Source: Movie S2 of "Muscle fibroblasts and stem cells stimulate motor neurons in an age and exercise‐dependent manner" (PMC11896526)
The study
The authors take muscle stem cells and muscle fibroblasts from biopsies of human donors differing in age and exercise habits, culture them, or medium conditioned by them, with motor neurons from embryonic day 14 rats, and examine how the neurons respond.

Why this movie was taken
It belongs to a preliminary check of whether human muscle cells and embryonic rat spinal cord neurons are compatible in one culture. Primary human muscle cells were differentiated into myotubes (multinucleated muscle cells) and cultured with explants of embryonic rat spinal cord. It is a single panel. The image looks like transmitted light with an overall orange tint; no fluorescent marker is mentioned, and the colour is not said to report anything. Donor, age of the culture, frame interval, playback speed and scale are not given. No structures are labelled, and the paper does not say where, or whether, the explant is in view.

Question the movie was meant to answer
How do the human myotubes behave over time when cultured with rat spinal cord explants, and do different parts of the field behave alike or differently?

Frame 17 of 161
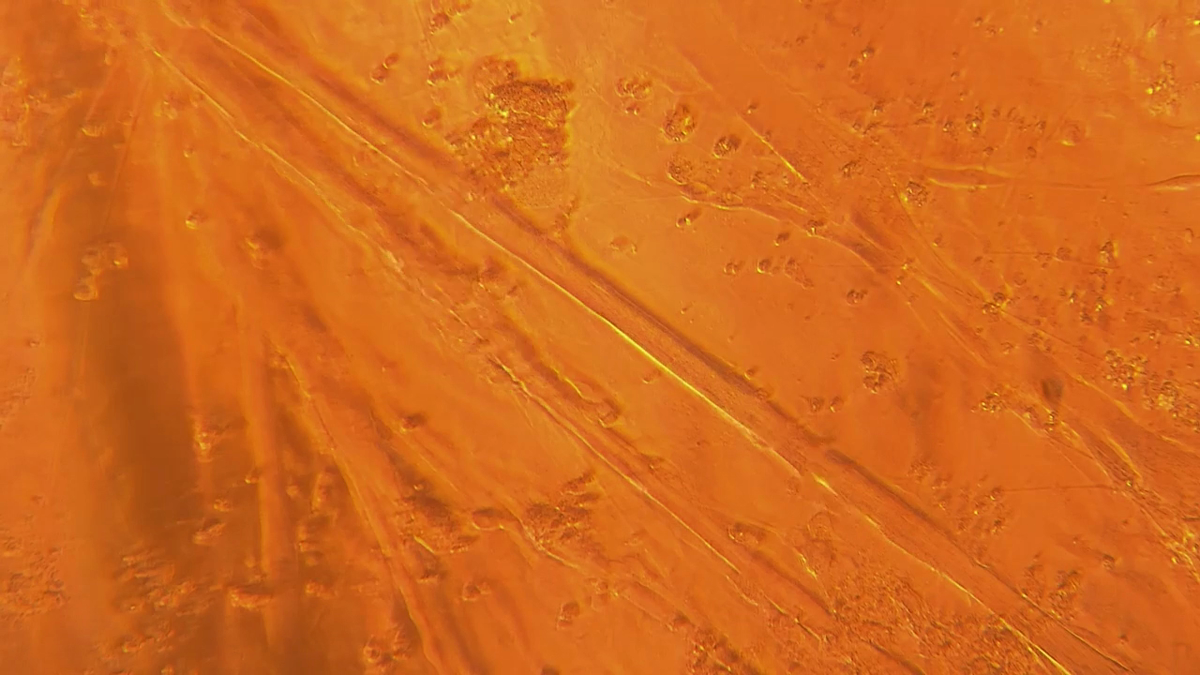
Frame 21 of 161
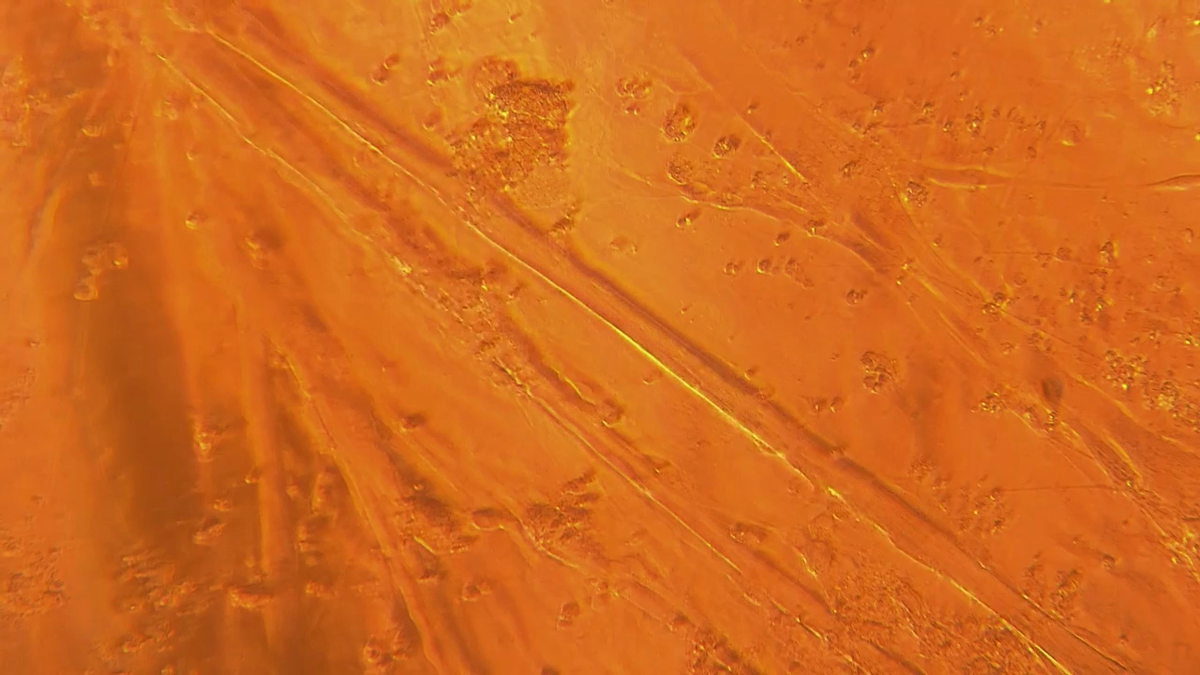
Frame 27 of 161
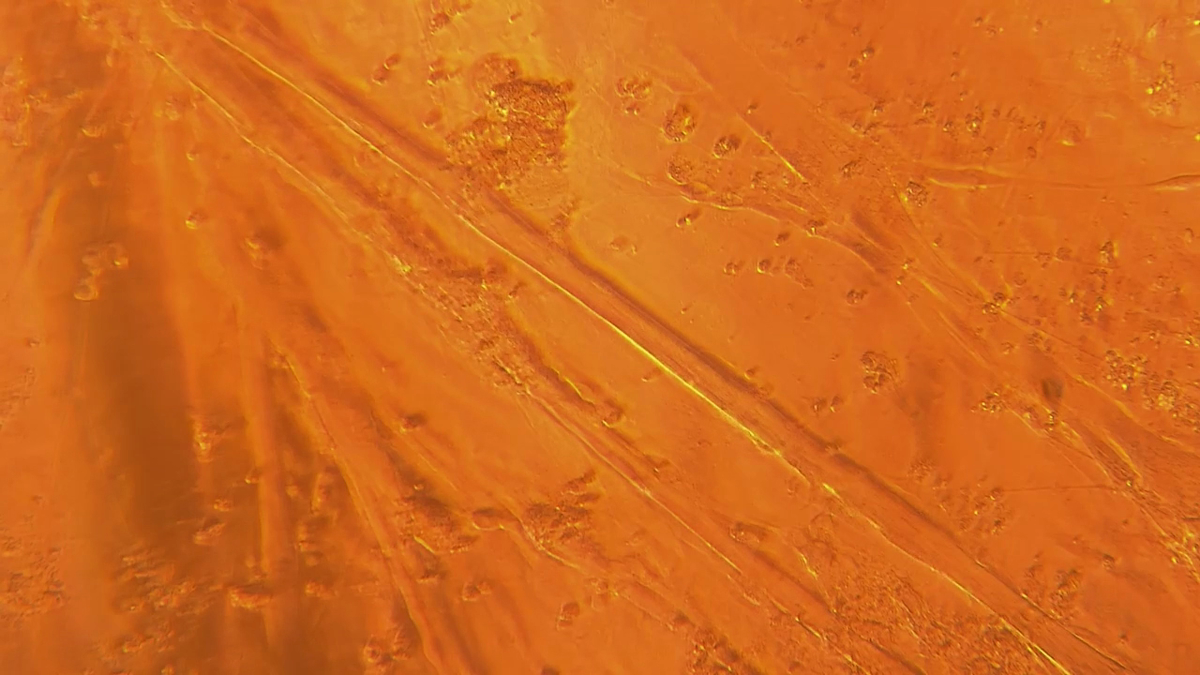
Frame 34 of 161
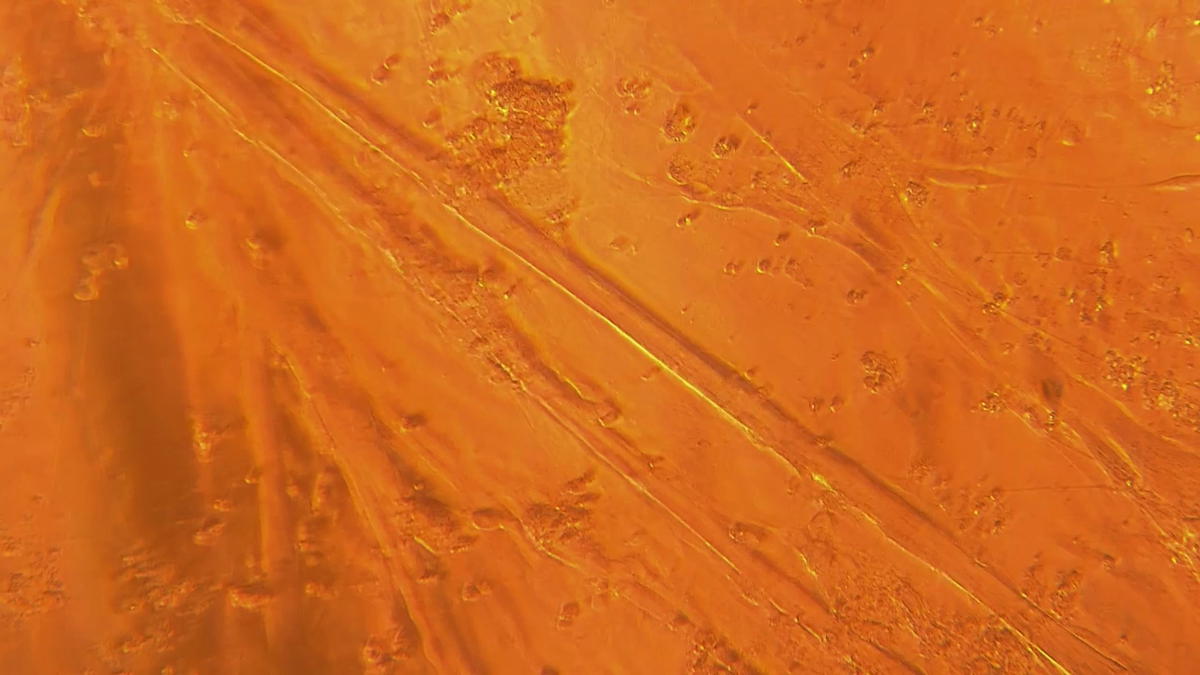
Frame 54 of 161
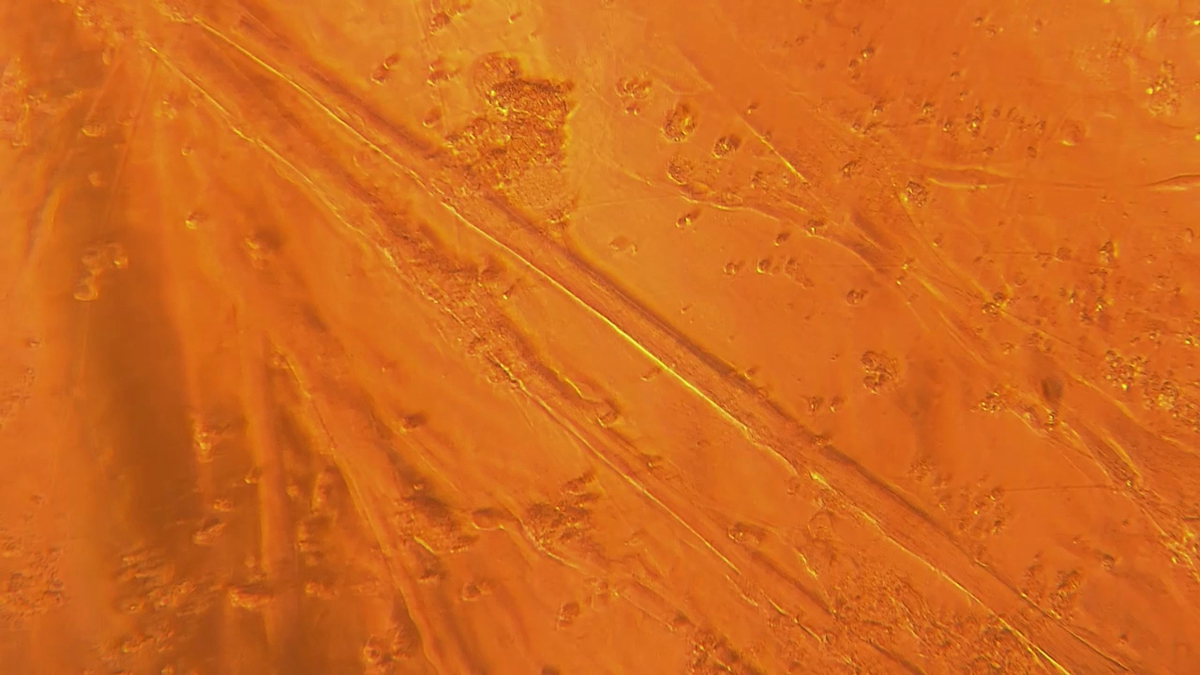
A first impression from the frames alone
Contractions come in a run whose pauses shorten at each step, then fail to shorten again. Seen: onsets at frames 17, 63, 101, 125 and 142 give intervals of 46, 38, 24 and 17 frames. By frame 161, 19 frames after the last onset, no sixth contraction has begun. Established: spinal cord networks in culture can fire in bursts, and some muscle membranes are spontaneously active. Inference: an ordered run looks less like random twitching and more like one drifting drive, such as a motor unit speeding up within a burst, or a membrane carried toward threshold by each preceding contraction (potassium build-up, residual calcium or stretch). Four intervals are few, and a monotonic order of four can arise by chance. The frame interval is not given and could be uneven.

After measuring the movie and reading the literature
Muscle contractions came closer together, from long rest
In one of three short movies, a pair of human muscle cells grown with rat spinal cord contracted five times with shorter and shorter pauses, but only four intervals were caught, the two companion movies do not show it, and the order may be chance.

What cannot be tested comes first: no neuron was recorded, no drug or explant-free control was filmed, frame time is unknown, and the claim rests on four intervals from one pair of myotubes in one of three movies.

Within that limit the observation is sound. Two parallel human myotubes contract together five times, at frames 17.1, 63.2, 100.7, 124.7 and 141.9, so 4 of 4 intervals fall in order: 46.1, 37.5, 24.0, 17.2. Each contraction rises quickly, holds a plateau and relaxes, with a width of 10-11 frames throughout. This internal clock is nearly constant while the intervals change 2.7-fold, so missing or resampled frames do not make the pattern, and distant parts of the field only drift. The claim that the pause then fails to shorten is true by only two frames.

The tubes start flat at their most relaxed position, which suggests a long preceding silence (inference), and return less completely each time. I tested whether this is a build-up that could drive the acceleration. Relaxation after the first contraction, read at matching delays, accounts for 74-91% of the rest shift before contractions 3-5 in three tube windows. The excess is small, falls before the last contraction in two of three windows, is almost absent in the adjacent clump, and edge positions rise at only one of three places. Slow recoil cut short by shorter pauses is the simpler reading.

The pattern repeats in 0 of 2 other movies. S3 beats about every 18 frames with 3.8% variation and a nearly flat rest position; S1 is irregular, with regions active at different times. Even S3 contains one falling stretch of four intervals, though small. By calculation a falling order of four has a 1 in 24 chance, and 1.5-4% with the observed ratio, before correcting for selection.

The best explanation is variable bursting of spinal motor neurons onto one contracting unit (0.75), with chance order (0.45) favoured over a real accelerating episode (0.30). The paper says contraction occurred only with explants (no data), the model is known for blocker-sensitive contractions of myotube units, and embryonic rat spinal cultures burst spontaneously.

The paper reports synchronous contraction but no timing; all six figure files and Appendix S1 were checked. The nearest known account is the review PMC6151842; only this interval sequence is left as new. Minutes-long recordings with frame times, then tubocurarine, tetrodotoxin and explant recording, would decide it.

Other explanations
Chance order of irregular bursts, 0.45, and real neural episode, 0.30: see best explanation.
Muscle-intrinsic build-up (calcium, potassium, stretch), about 0.18. For: rest shortening rises before each contraction and 9-26% of it exceeds what contraction 1 alone predicts. Against: the rest is accounted for by shorter pauses, slow passive recoil can also give the excess, the excess falls again before contraction 5 in the middle and lower tubes (0.48 to 0.25 and 0.66 to 0.35 px), the clump shows almost none (0.05-0.11 px), and the pause did not shorten again when rest shortening was highest. Untested without drugs.
A single motor unit accelerating spike by spike within one burst is a minor form of the neural episode, about 0.05 of its 0.30: each event is a roughly 10-frame plateau, more like a short tetanus than a twitch (inference).
File timing, stage motion, focus or other, about 0.07; the tested artefacts are excluded in the pixels, and no original time stamps exist to check the frame rate.

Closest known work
Nearest: PMC6151842 (opened in passages), review of the same rat-explant/human-muscle model. Same: innervation-driven contractions and units of myotubes with their own frequencies; it also cites rat-rat cultures in which strychnine or bicuculline gives episodic, rhythmic, tetanic contractions of myotube bundles. Left as new: only the interval sequence and incomplete return in one unit.
PMC7599749 (opened): human myoblast line with rat explants, about 1.2 Hz, stopped by alpha-bungarotoxin and tubocurarine, raised by glutamate; mean frequency only in the passages read.
PMC7190368 (opened): rat spinal cord with C2C12 muscle; variable baseline contractions, regular after glutamate; no acceleration in the passages read.
PMC7198714 (opened): E14 rat spinal slices burst spontaneously; oscillations inside bursts usually slow toward the end, a different time scale and direction.
PMC8855656 (opened): model of episodic spinal rhythm; cycle period lengthens early in an episode, opposite direction.
PMC8087923 (opened): no match for the rhythm terms.

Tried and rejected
Dropped or duplicate frames, keyframe spikes, stage drift and focus change: rejected as causes. First tracking attempt failed on a software option and was replaced by gradient-based tracking. Event timing in the lower main-tube window was unreliable. The 5.3-5.5 frame rise time for event 5 is a window overlap with the previous fall. Falling stroke (8.7 to 2.8 px) is not weakening: rest rises under a nearly fixed plateau; plateaus drift slightly, up 6-8% in one tube window and down 6-7% in two others. Build-up of shortening as a clear driver of the acceleration: not supported, most of the rise follows from the shorter pauses.

